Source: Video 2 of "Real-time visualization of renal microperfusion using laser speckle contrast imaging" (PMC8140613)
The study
The authors test laser speckle contrast imaging (LSCI), a non-contact, full-field optical method, as a way to view blood flow near the surface (cortex) of slaughterhouse pig kidneys perfused outside the body by machine with diluted autologous blood at 37°C, under several imposed changes in blood flow.

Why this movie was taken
It belongs to the gas-bolus experiment, in which 4 ml of gas is injected into the arterial line; here the gas is oxygen. One panel shows a whole kidney in its holder as a pseudo-colour LSCI map. Colour reports relative perfusion in arbitrary units, derived from motion blurring of the speckle pattern; no colour bar is printed, but blue is presumably low and red high. Raw images were recorded at 3.125 frames/s with a field of about 19 × 14 cm. Playback speed and injection time are not stated.

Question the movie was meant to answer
Does the perfusion signal across the kidney surface change over the recording, and if so where, when and in what spatial pattern?

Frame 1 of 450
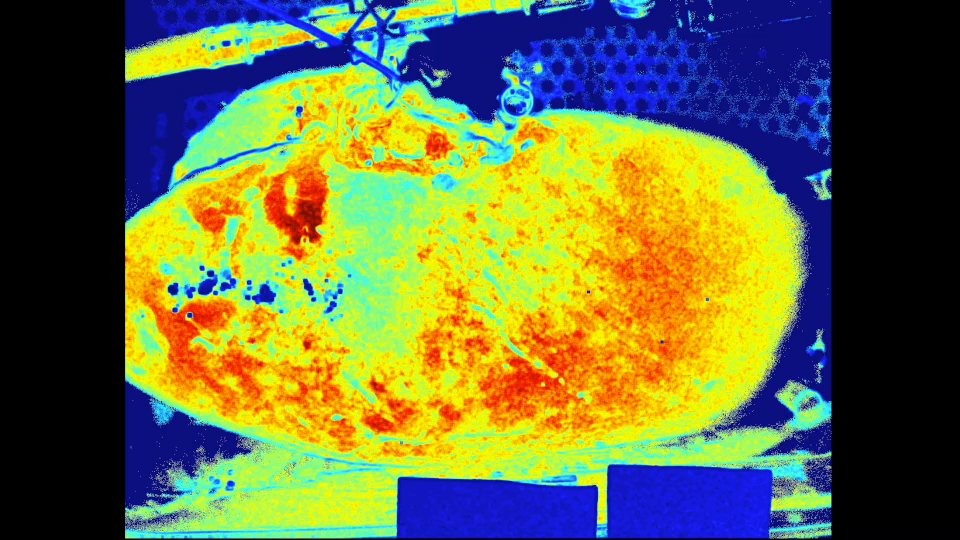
The kidney is alive on a machine circuit: with no nerves or heart attached, pump-driven flow and its own arterioles set its perfusion. Diluted blood enters at the hilum, on the indented border beside the cannulas, and normally runs through segmental, interlobar, arcuate and interlobular arteries into the glomeruli, then the peritubular capillaries. LSCI samples only the outermost cortex, so its signal mostly reflects red cells moving in superficial capillaries and small vessels.

Renal arteries are functionally end arteries, with few collaterals. Injected gas should therefore lodge in small branches and silence the cortex downstream in patches. Oxygen can dissolve, bind haemoglobin and be consumed, so such blocks might clear sooner than with air.

In this frame most of the cortex is perfused, but unevenly. Signal is high along the convex border, across the larger pole and in patches at the opposite pole, and lower in a band running from the hilum across the mid-kidney. That band may be a poorly supplied territory, though surface covering or lighting could contribute. The weaker rim partly reflects curvature, and the tiny blank spots are probably glare. The holder also gives signal, so values are relative. Whether gas has entered cannot be told yet; this is the reference state.

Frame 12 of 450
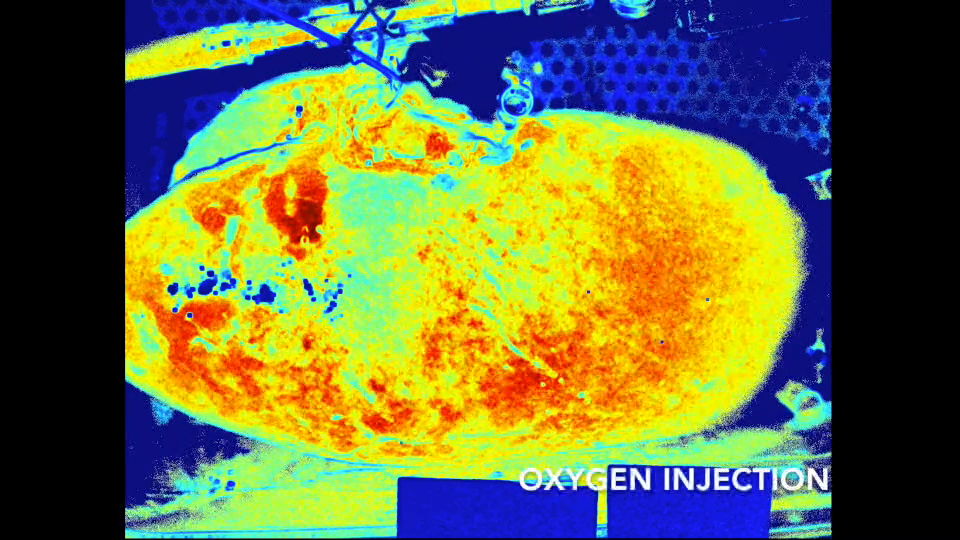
The cortex holds a steady flow pattern over this interval, with no territory shutting down. The well-perfused patches along the convex border and at both poles, and the low band across the mid-kidney, keep their places and levels, and the remaining fine grain flickers without a trend, as speckle noise would. Pump output and the distribution of arteriolar resistance are therefore probably stable.

An "OXYGEN INJECTION" caption has faded in, confirming the gas. It may mark the moment of injection or simply title the clip. If it marks the injection, the bolus has not yet visibly obstructed surface flow: it may still be in the arterial line or large hilar branches, where gas and blood can pass together before bubbles wedge in narrower vessels. The mid-kidney band, already present and unchanged, should not be counted as a response to the gas unless it later deepens or spreads.

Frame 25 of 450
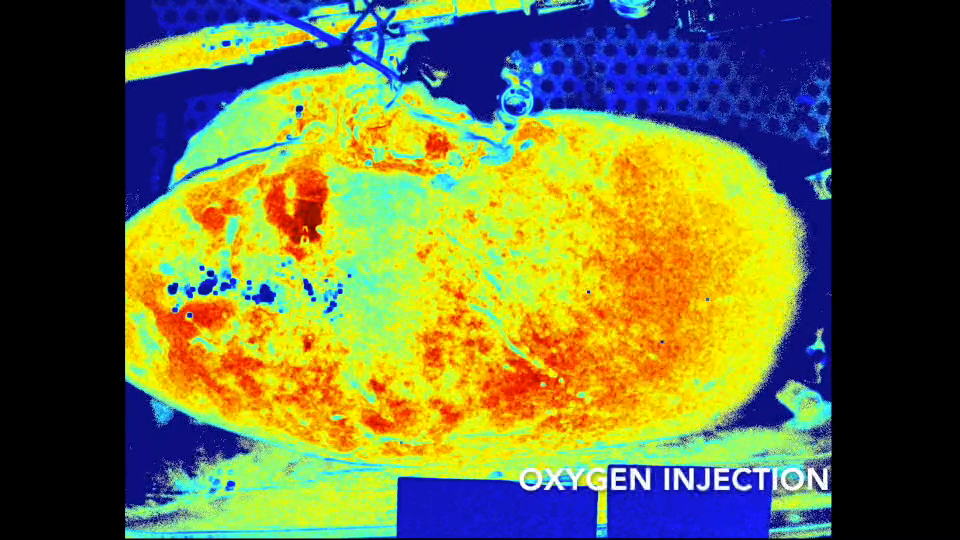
The kidney surface is still perfused as before, and no cortical territory has lost flow. The larger pole, the convex border and the patches at the opposite pole keep their signal, and the mid-kidney band has neither deepened nor spread. The larger pole rises and falls slightly, but no more than between neighbouring frames. That could be pump pulsatility sampled at a low rate, or simply speckle noise.

The clearest change lies off the organ, where the holder beside the larger pole gains some signal. No blood flows there, so this is probably vibration, fluid movement or a change in light. It shows that small, diffuse shifts should not be read as vascular events.

If oxygen has already been injected, it has not yet blocked enough cortical vessels to show at the surface. A real embolic effect should appear as a sustained drop confined to the cortex supplied by the blocked branches.

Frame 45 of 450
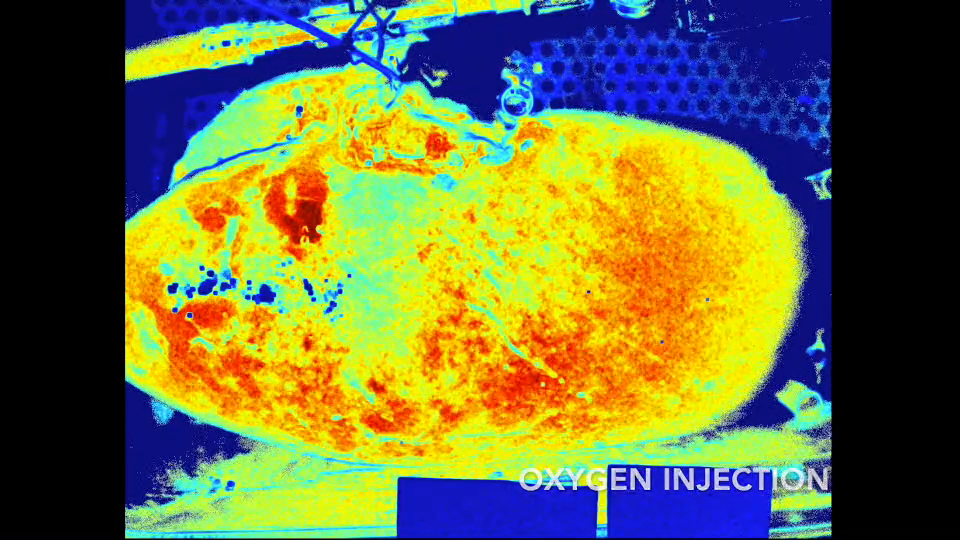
The kidney's cortical flow is still at its reference level: no territory has dropped out, and none has gained flow in the lasting way expected if blood were being diverted from blocked branches. The larger pole, the convex border and the patches at the opposite pole keep their outlines. The mid-kidney band keeps its edges and depth, and the larger pole's small variations stay within frame-to-frame flicker.

The caption is starting to fade, which says nothing about whether the gas has finished entering. Arterial blood normally reaches the cortex within seconds, so a bolus already in the renal artery should soon show itself. With injection time and playback speed unknown, however, this steadiness cannot separate gas still upstream from gas that has arrived but blocked too few superficial vessels to detect. The holder's signal also shifts locally while the cortex stays steady, so those shifts are not following renal flow.

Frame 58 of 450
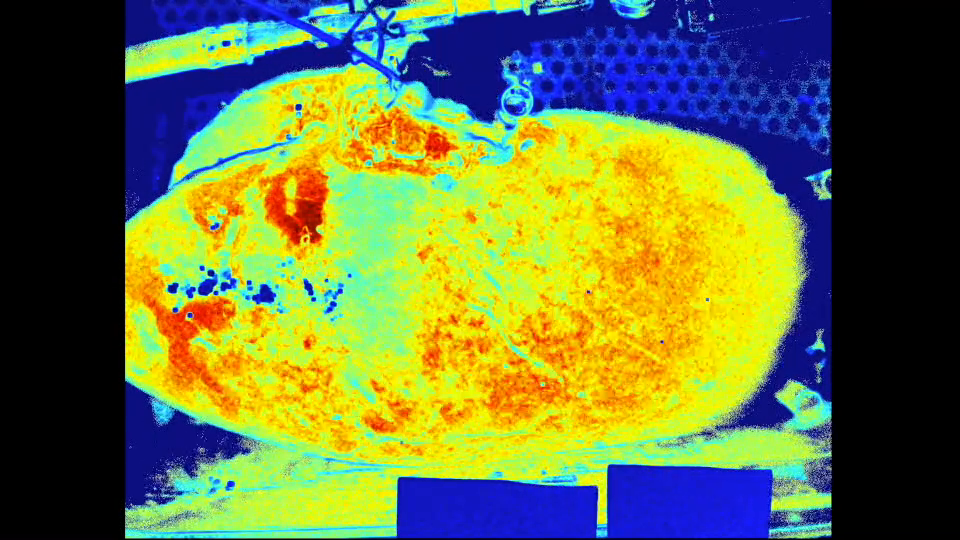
Oxygen is now probably entering the kidney, and surface flow begins to fall: this is the first drop that exceeds the earlier flicker. The tubing beside the hilum changes first. Around frame 52 a bounded segment about 8 mm long loses signal, clears, and is followed by longer low segments, as expected when gas replaces the scattering blood. A rounded bulge appears on the hilar border at the same moment, and the adjoining hilar tissue gains signal while the cortex still holds its level. The bulge could be a vessel distended by gas or pressure, or simply the cannula or tissue moving. Only from about frame 57 does signal fall across the larger pole and convex border together.

This order, line and hilum before cortex, fits a bolus passing into the renal artery and holding back red cells in many downstream branches at once. The decline is diffuse, without the sharp territorial edges I expected from wedged emboli, so a brief fall in total inflow, as gas displaces blood or raises resistance, is equally possible. The signal is reduced but not abolished.

The intense patch beside the hilum barely changes, so it may be surface fluid rather than cortex. A small patch near the opposite pole fades around a new glare-like spot, which makes it doubtful as a local block.

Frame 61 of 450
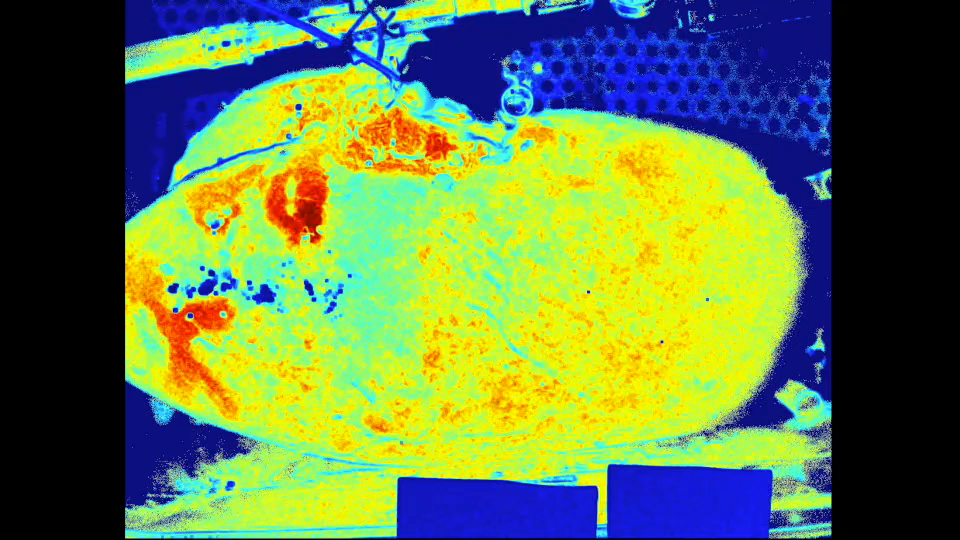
The kidney is now losing surface flow across nearly all of its cortex, so the drop that began earlier is deepening, not reversing like flicker. The larger pole, convex border and mid-kidney patches fade together, little at first and then steeply, while the holder stays nearly constant, which argues against a lighting change. The low mid-kidney band also blurs outward as its neighbours sink toward its level.

The former high-flow patches survive as weaker remnants in the same places, and no sharply bounded territory goes silent. Such a shared fall fits reduced inflow upstream, probably gas displacing blood or raising resistance in the main artery or its large branches. Many small emboli scattered through all territories could look similar. Red cells still move, so flow is reduced, not stopped.

The intense patch beside the hilum and the branching one at the smaller pole barely change. I earlier counted the latter as perfused cortex, but it may be blood or fluid moving on the surface.

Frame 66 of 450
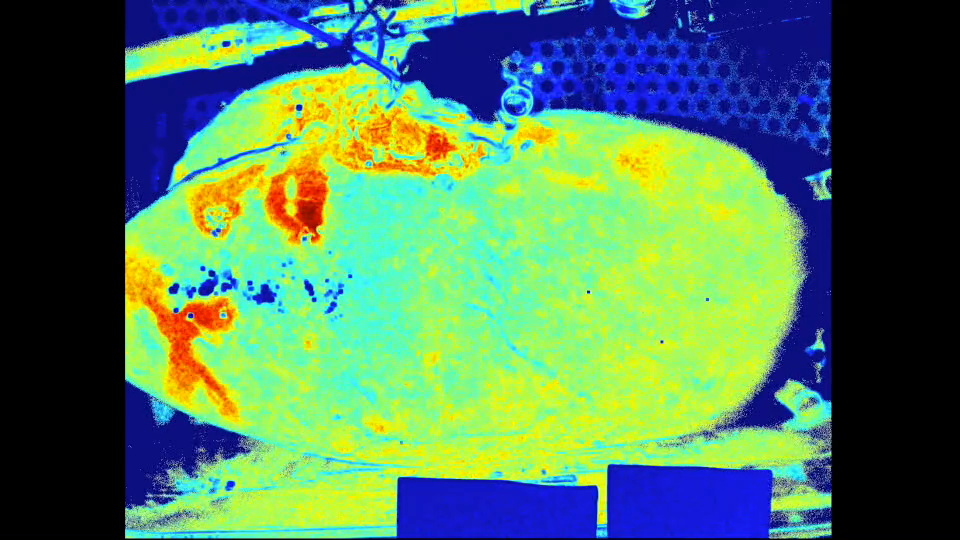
The kidney keeps losing surface flow, and the loss now reaches every visible cortical territory. Regions with the strongest signal fall furthest: the mottled high-flow areas of the larger pole and convex border nearly vanish, leaving a few weak remnants, including one on the hilar side of the larger pole. The mid-kidney band, already low, falls a little further and merges with the cortex beside it, with no sharp territorial border.

This continued, shared decline again favours obstruction upstream, probably gas in the renal artery or its large branches, though widespread small emboli remain possible. Low-signal segments, probably gas, are still present in the tubing beside the hilum. Part of the hilar tissue fades too, while the intense surface patches persist, which strengthens the suspicion that they do not track cortical inflow.

The cortex now reads close to the bloodless holder, but that does not mean flow has stopped, because different materials give different background signals. In another recording of the same kidney, cortex whose branch is occluded sinks well below both the holder and the present level. Red cells are therefore probably still moving, at a much reduced rate.

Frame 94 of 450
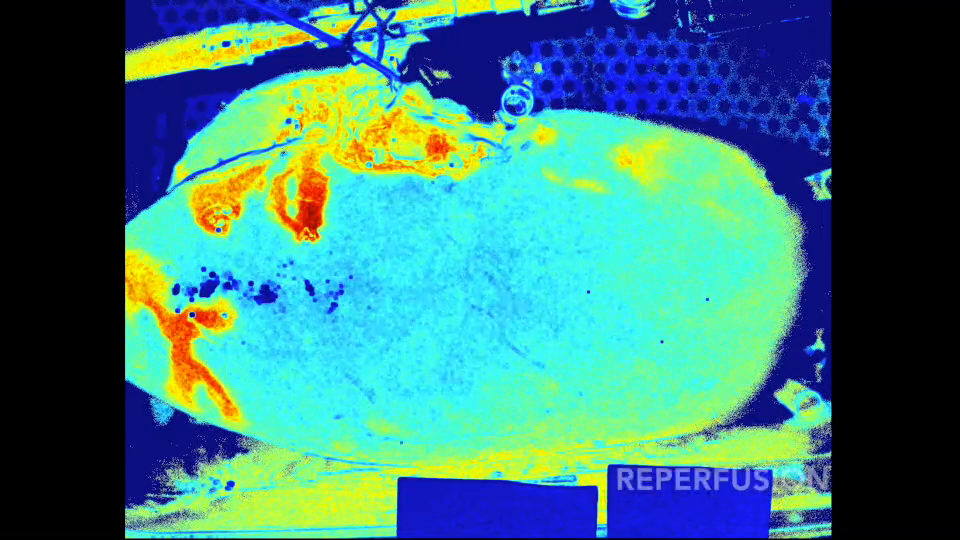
The kidney's superficial cortex sinks to its lowest flow so far, with no recovery yet. The fall is steady but slows, as expected if inflow is blocked or strongly reduced and the microvessels are draining their remaining pressure. The tubing beside the hilum regains its earlier signal by about frame 72, so the gas has probably left that stretch while the cortex goes on falling. The block now seems to lie within the kidney or its main artery.

Even the last mottled remnants on the larger pole and convex border dissolve, leaving a smooth gradient, lowest in the mid-kidney and higher toward the rim. A rim-to-centre gradient does not follow arterial territories, so it probably reflects curvature and lighting over near-static tissue. The loss of local pattern supports a shared block over a few scattered ones, although very many small emboli would look the same. The hilar-side patch on the larger pole survives, as the other surface patches do, so it too may not be cortical flow.

The cortex now reads below the holder, and the larger pole is about as low as in another recording of this kidney in which its branch is occluded. Surface flow is therefore probably close to arrest. A "REPERFUSION" caption is appearing, but the cortex has not visibly begun to refill.

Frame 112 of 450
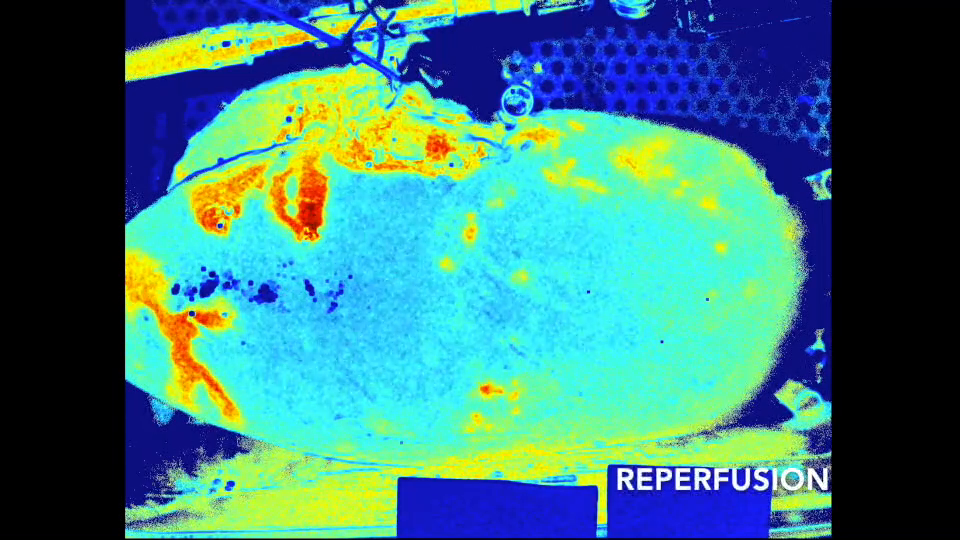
The kidney is beginning to refill, through scattered points rather than as a whole. The first focus of flow appears in the mid-kidney near the convex border; others follow below the hilum, then across the hilar side and rim of the larger pole. Each stays in place, strengthening and widening, so these are not speckle flicker. Each focus is probably cortex fed by one or a few small arteries that have reopened as pressure pushes gas onward or oxygen dissolves.

The cortex between them stays at its minimum, and the mid-kidney toward the smaller pole even sinks slightly further, with no new foci there. This patchiness weakens my case for a purely upstream block. In another recording of the same kidney, releasing an occluded branch refills its whole territory almost at once. Gas has probably also lodged in many small branches here, though uneven opening pressures under weak inflow could look similar.

The hilar-side patch on the larger pole strengthens and gains neighbours, so I probably doubted it wrongly: it may be residual cortical flow.

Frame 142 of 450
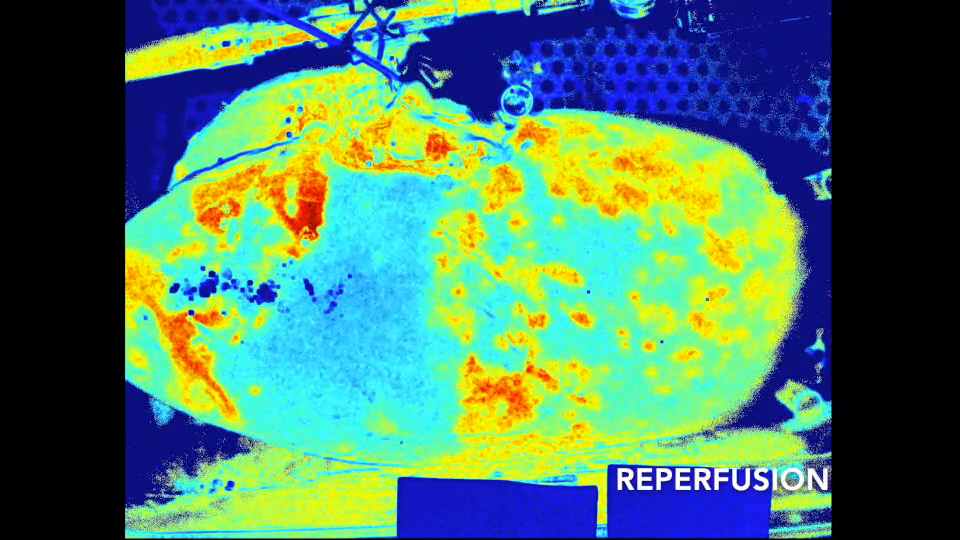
The kidney is reperfusing quickly but mosaically, as small cortical units reopen one after another. On the larger pole and convex border, the early foci widen and new ones appear between them, merging on the hilar side. Separate foci are mostly about 2-7 mm across when they first appear, about right for an arcuate branch or a cluster of interlobular arteries. The smaller pole follows later, with patches appearing around the intense surface areas. Gas probably clears as pressure pushes bubbles through and oxygen dissolves, but uneven arteriolar opening could look similar.

The mid-kidney stays near its minimum from the hilum almost to the convex border. Its edge toward the larger pole is now sharp and nearly straight, as expected between end-artery territories with few collaterals. In another recording of the same kidney, occluding a branch silences the larger pole up to almost this same line, so it is probably the border of that branch's territory. I reported no such border while flow fell; refilling has exposed one. Only about a third of the silent area, mainly toward the hilum, was clearly low before the drop. An older supply deficit may contribute there, but elsewhere trapped gas is the likelier reason for the delay.

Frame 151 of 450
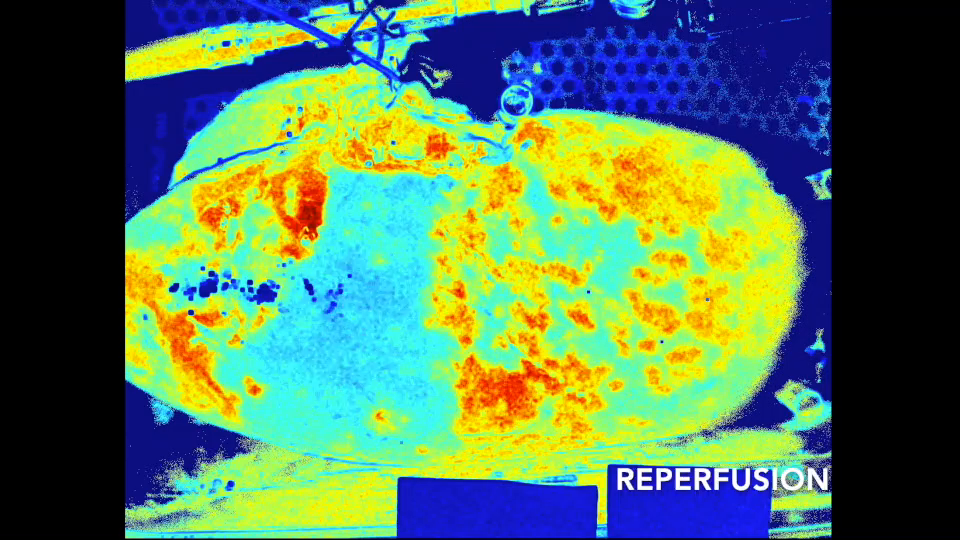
The kidney keeps reperfusing by both routes at once: open cortical units carry more flow, and neighbouring units join them. On the hilar side of the larger pole, separate foci fuse into a broad field. Farther into that pole, small weak spots strengthen in place and enlarge, so the silent cortex between them shrinks to a few islands. The focus near the convex border also intensifies. Growth from many fixed points, without a front sweeping from the hilum, fits small arteries clearing independently. Each cleared branch probably lowers total resistance and helps inflow recover, though pump pressure is not shown.

The mid-kidney territory still lags behind its straight border, as expected with few collaterals. However, its signal lifts slightly, and a small focus strengthens inside it near the convex border. At least part of it can therefore be resupplied, which fits slow gas clearance better than a fixed low supply, except perhaps toward the hilum.

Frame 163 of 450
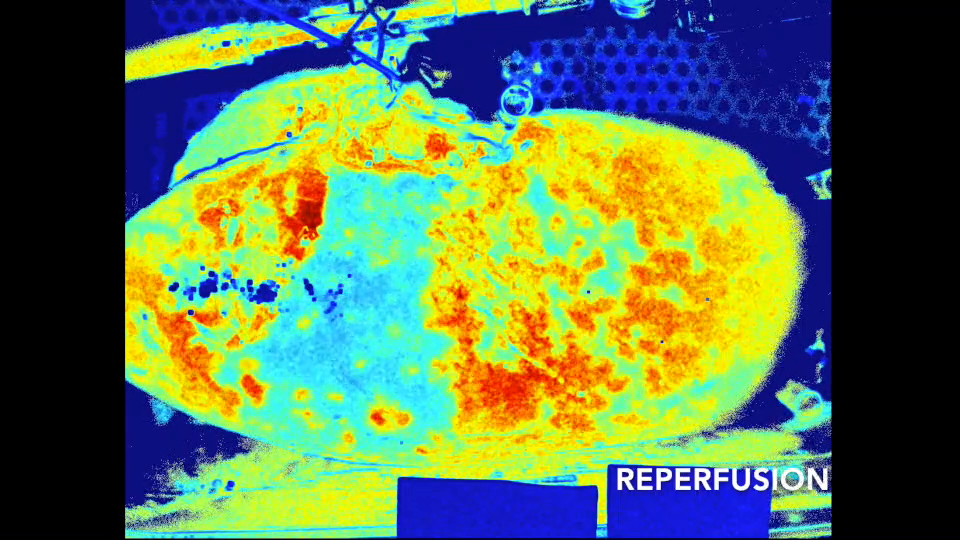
The kidney continues to refill, and reopening has now clearly spread into the mid-kidney territory that had lagged. Several small, separate foci emerge and strengthen there, mostly toward the convex border, and the first of them develops an intense core. They arise inside the territory while its straight border toward the larger pole barely moves. That argues against blood seeping across from the neighbour through collaterals, and suggests that the territory's own small arteries are clearing one by one. Delayed gas clearance therefore probably explains most of its silence, with a weaker baseline supply contributing mainly toward the hilum, although most of the territory still reads low.

The larger pole is further along: its patches widen from fixed positions and fuse into a continuous field, leaving shrinking islands of low flow. This steady merging fits neighbouring cortical units reopening at different times. Bubble passage, oxygen dissolution and arteriolar relaxation could each set that timing, and surface flow alone cannot separate them.

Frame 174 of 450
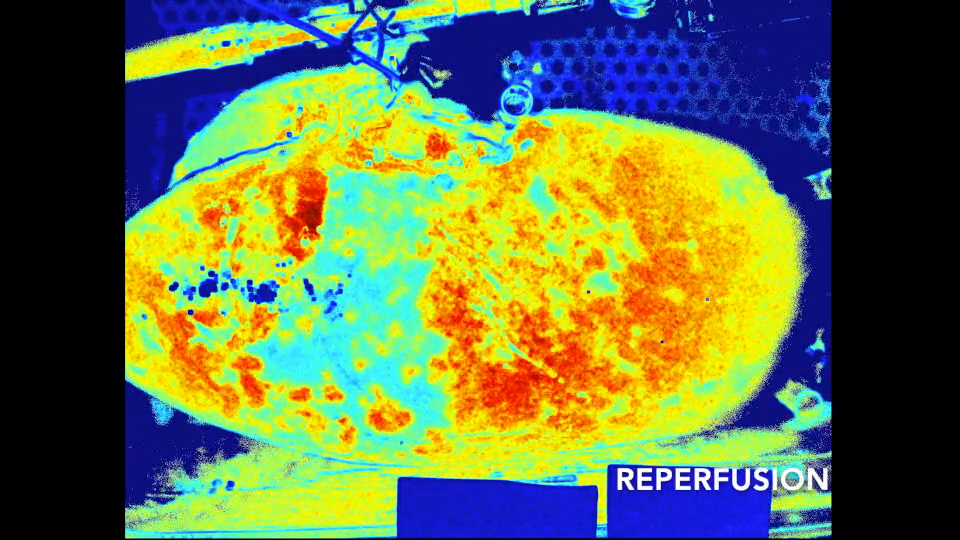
The kidney's larger pole is close to uniformly reperfused, while the mid-kidney territory is now at the mosaic stage the pole passed through earlier. In the pole, high-flow patches fuse into one field. The remaining low islands shrink from their edges while their own signal rises, and only a few persist, mainly toward mid-kidney and along the convex rim. These are probably the units whose arteries cleared last, though local capillary spread from perfused neighbours could also close such small gaps.

In the mid-kidney, foci near the convex border strengthen into a row of patches, new spots appear deeper in, and the hilar part lifts more diffusely. The straight border toward the larger pole still holds. This repeat of the same sequence, only later, supports delayed clearance of the territory's own branches over a fixed supply deficit. Its central part remains lowest, so whether it ends below its neighbours, as before the gas, is still open.

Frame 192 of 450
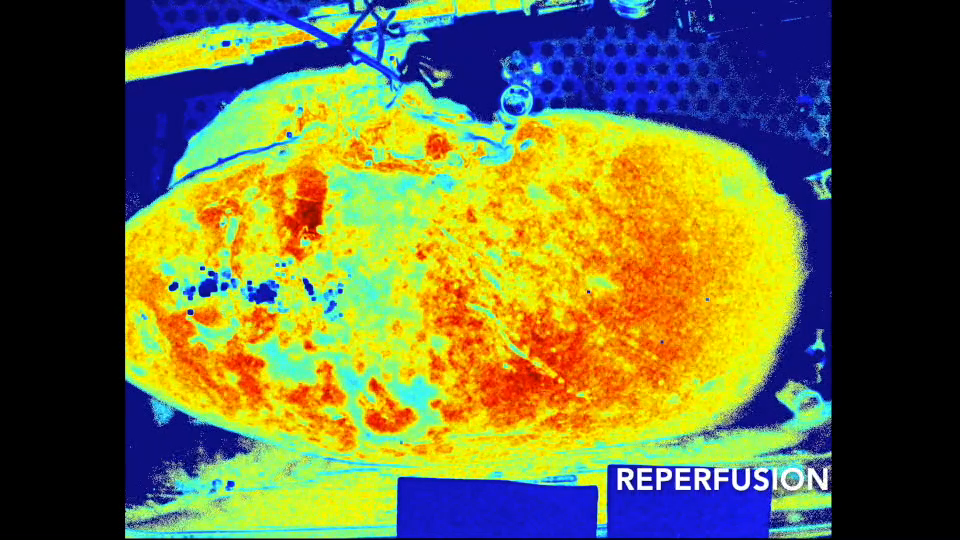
The kidney is finishing reperfusion of its larger pole while the mid-kidney territory catches up. In the pole, most remaining low islands fill and merge. The last distinct one, surrounded by well-perfused cortex, shrinks slowly in place, and those along the convex rim fade. Units that opened early change little, so the gain now comes mainly from late units joining, probably as the last gas leaves their small arteries.

The mid-kidney rises across its whole width: patches multiply and fuse in its centre, while the hilar part lifts more evenly. Its straight border blurs because the territory itself gains flow, not because the neighbouring field advances into it, which again points to recovery through its own branches and weakens the idea of a fixed deficit.

Low flow is now concentrated in sharp-edged islands toward the convex border and smaller pole, some directly beside an intense focus. Such persistence next to open cortex suggests local collateral or capillary spread is limited, so I gave it too much weight. The hilar part still reads below its neighbours, as it did before the gas.

